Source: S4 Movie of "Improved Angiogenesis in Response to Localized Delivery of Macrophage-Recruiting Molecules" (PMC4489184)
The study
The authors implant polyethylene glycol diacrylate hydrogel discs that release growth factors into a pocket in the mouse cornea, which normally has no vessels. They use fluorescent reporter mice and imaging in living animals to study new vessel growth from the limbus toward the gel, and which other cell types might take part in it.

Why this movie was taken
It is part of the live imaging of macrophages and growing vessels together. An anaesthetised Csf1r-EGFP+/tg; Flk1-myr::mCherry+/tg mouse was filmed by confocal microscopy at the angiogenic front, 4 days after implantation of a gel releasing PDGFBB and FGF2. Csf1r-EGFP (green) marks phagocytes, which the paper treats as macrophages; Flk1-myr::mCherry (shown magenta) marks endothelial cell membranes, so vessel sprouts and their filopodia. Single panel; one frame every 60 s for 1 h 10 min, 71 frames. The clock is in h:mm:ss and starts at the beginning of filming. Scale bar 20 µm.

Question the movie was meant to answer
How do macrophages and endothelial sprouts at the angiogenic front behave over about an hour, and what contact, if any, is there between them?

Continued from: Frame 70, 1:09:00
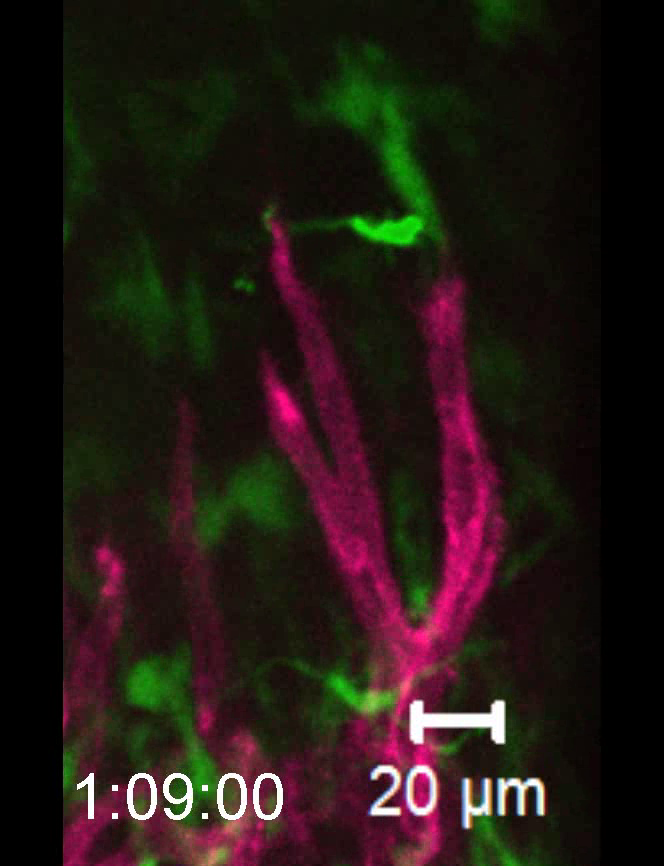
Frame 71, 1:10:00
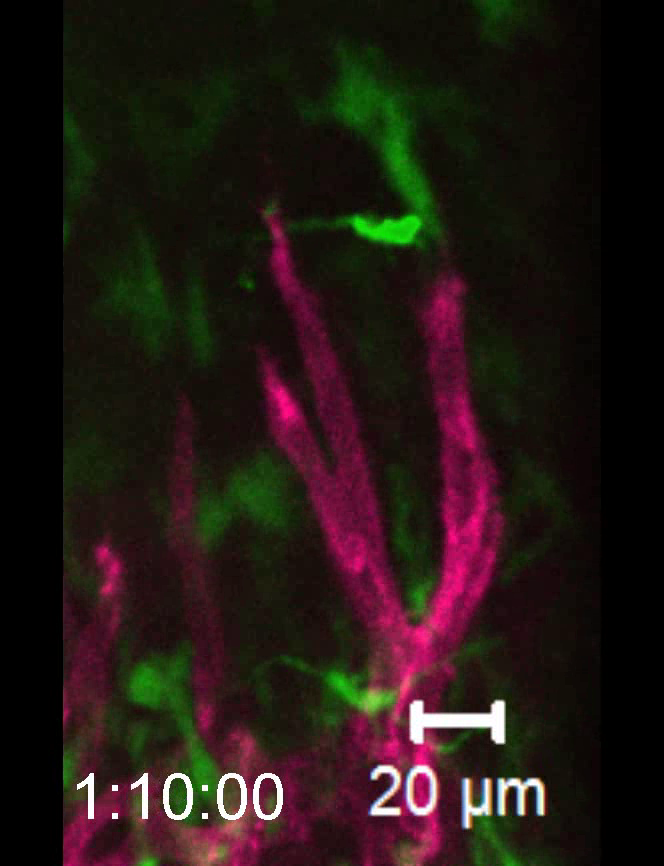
In this last minute neither the vessels nor the phagocytes change beyond frame-to-frame variation, so the arrangement at the front holds. The compact phagocyte still sends its single Csf1r-EGFP-positive process to the left sprout, just behind its tip, though the tuft there is faint. The phagocyte at the fork's base keeps its fine curved process, and the tail near the dimmer vessel persists, so it was not a one-frame flicker, although a second cell remains possible.

Over 70 minutes, then, the phagocytes repeatedly extend and withdraw processes within minutes, mostly without moving their bodies, while the vessels change more slowly: the left sprout gains several micrometres and its side branch about three, but the right sprout does not lengthen and loses its narrow leading extension. No fusion is seen. One phagocyte probably reaches between two tips, and another's association with the right tip seems to loosen. Contact looks selective and reversible rather than a fixed scaffold. Macrophages might still be sensing or signalling to endothelium, but one hour at one front cannot show whether they guide sprouting, and membrane contact remains unresolved.

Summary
Growth factors from the gel draw endothelial sprouts from the limbus into the cornea, among resident or recruited phagocytes. Two tempos appear. Csf1r-EGFP phagocytes extend and withdraw processes within minutes while their bodies mostly stay put. By 0:34:00 the compact phagocyte beside the right tip has a long, thin process reaching the left tip; it keeps this to 1:10:00 while its shorter protrusions come and go. The elongated phagocyte overlaps the right tip until about 0:52:00, then appears to withdraw. Near the dimmer vessel, one phagocyte is an exception to the stationary pattern: it probably moves toward the limbus onto a rounder neighbour between about 0:42:00 and 1:02:00.

The sprouts change more slowly. Measured from landmarks along the stalks, the left sprout lengthens by about 4–7 µm, mostly after 0:24:00, and its side branch by about 3–4 µm, roughly half or less of it by 0:24:00. The left tip starts nearer the limbus than the compact phagocyte and ends level with it or just ahead. The right sprout's shaft does not lengthen, and its narrow leading extension recedes by about 3–4 µm, mainly between 0:12:00 and 0:30:00, leaving a blunter tip. No fusion is seen.

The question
Partly answered. Phagocytes stay near the front and remodel quickly, while at least the left sprout advances slowly (compare 0:00:00, 0:24:00, 0:51:00 and 1:10:00). Contacts appear selective and variable in duration: the elongated cell overlaps the right tip at 0:00:00–0:51:00 but has left a gap by about 0:56:00, whereas the compact cell's process reaches the left sprout from 0:34:00 to 1:10:00. That process keeps its place in the tissue as the left tip grows up to it and slightly past it, so growth of the sprout helped make the contact. The side branch lengthens without an obvious bright phagocyte partner, so close contact does not seem required for extension over this hour. Confocal overlap cannot prove membrane contact, and one front without macrophage perturbation cannot show guidance. In other systems, macrophages bridge sprouts during fusion in mouse hindbrain (PMC4678116), and removing them from zebrafish wounds leaves sprouts poorly directed and unable to extend or join (PMC6028026).

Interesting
1. Neighbouring sprouts advance unequally. The left sprout and side branch lengthen while the right tip blunts, despite its long phagocyte association. The right tip's extension recedes some 25 minutes before the elongated phagocyte leaves, so the phagocyte's departure did not cause it. The tip cells may differ in VEGF/Notch state, or phagocytes may restrain some tips. I am fairly sure of the left growth, unsure of the cause. Track tips in 3D over several hours, with a Notch reporter and macrophage depletion.

2. One phagocyte process is kept while the others turn over. It could be stabilised by adhesion or local chemoattractant, although at 1:10:00 it meets the left sprout's flank and may continue faintly past it. Because it stays fixed while the sprout grows by, it may simply lie along matrix. Persistence is fairly certain, adhesion is not. Test with high-resolution stacks, collagen imaging and laser cutting of the process.

3. Just behind the side branch's tip, a patch of endothelial membrane signal brightens within about two minutes near 0:59:00 and stays bright, while nearby stalk does not. It may be crowded or folded membrane as a cell shifts forward, or a local change in depth. The brightening is clear, its meaning is not. Test with 3D stacks plus junction and nuclear labels.

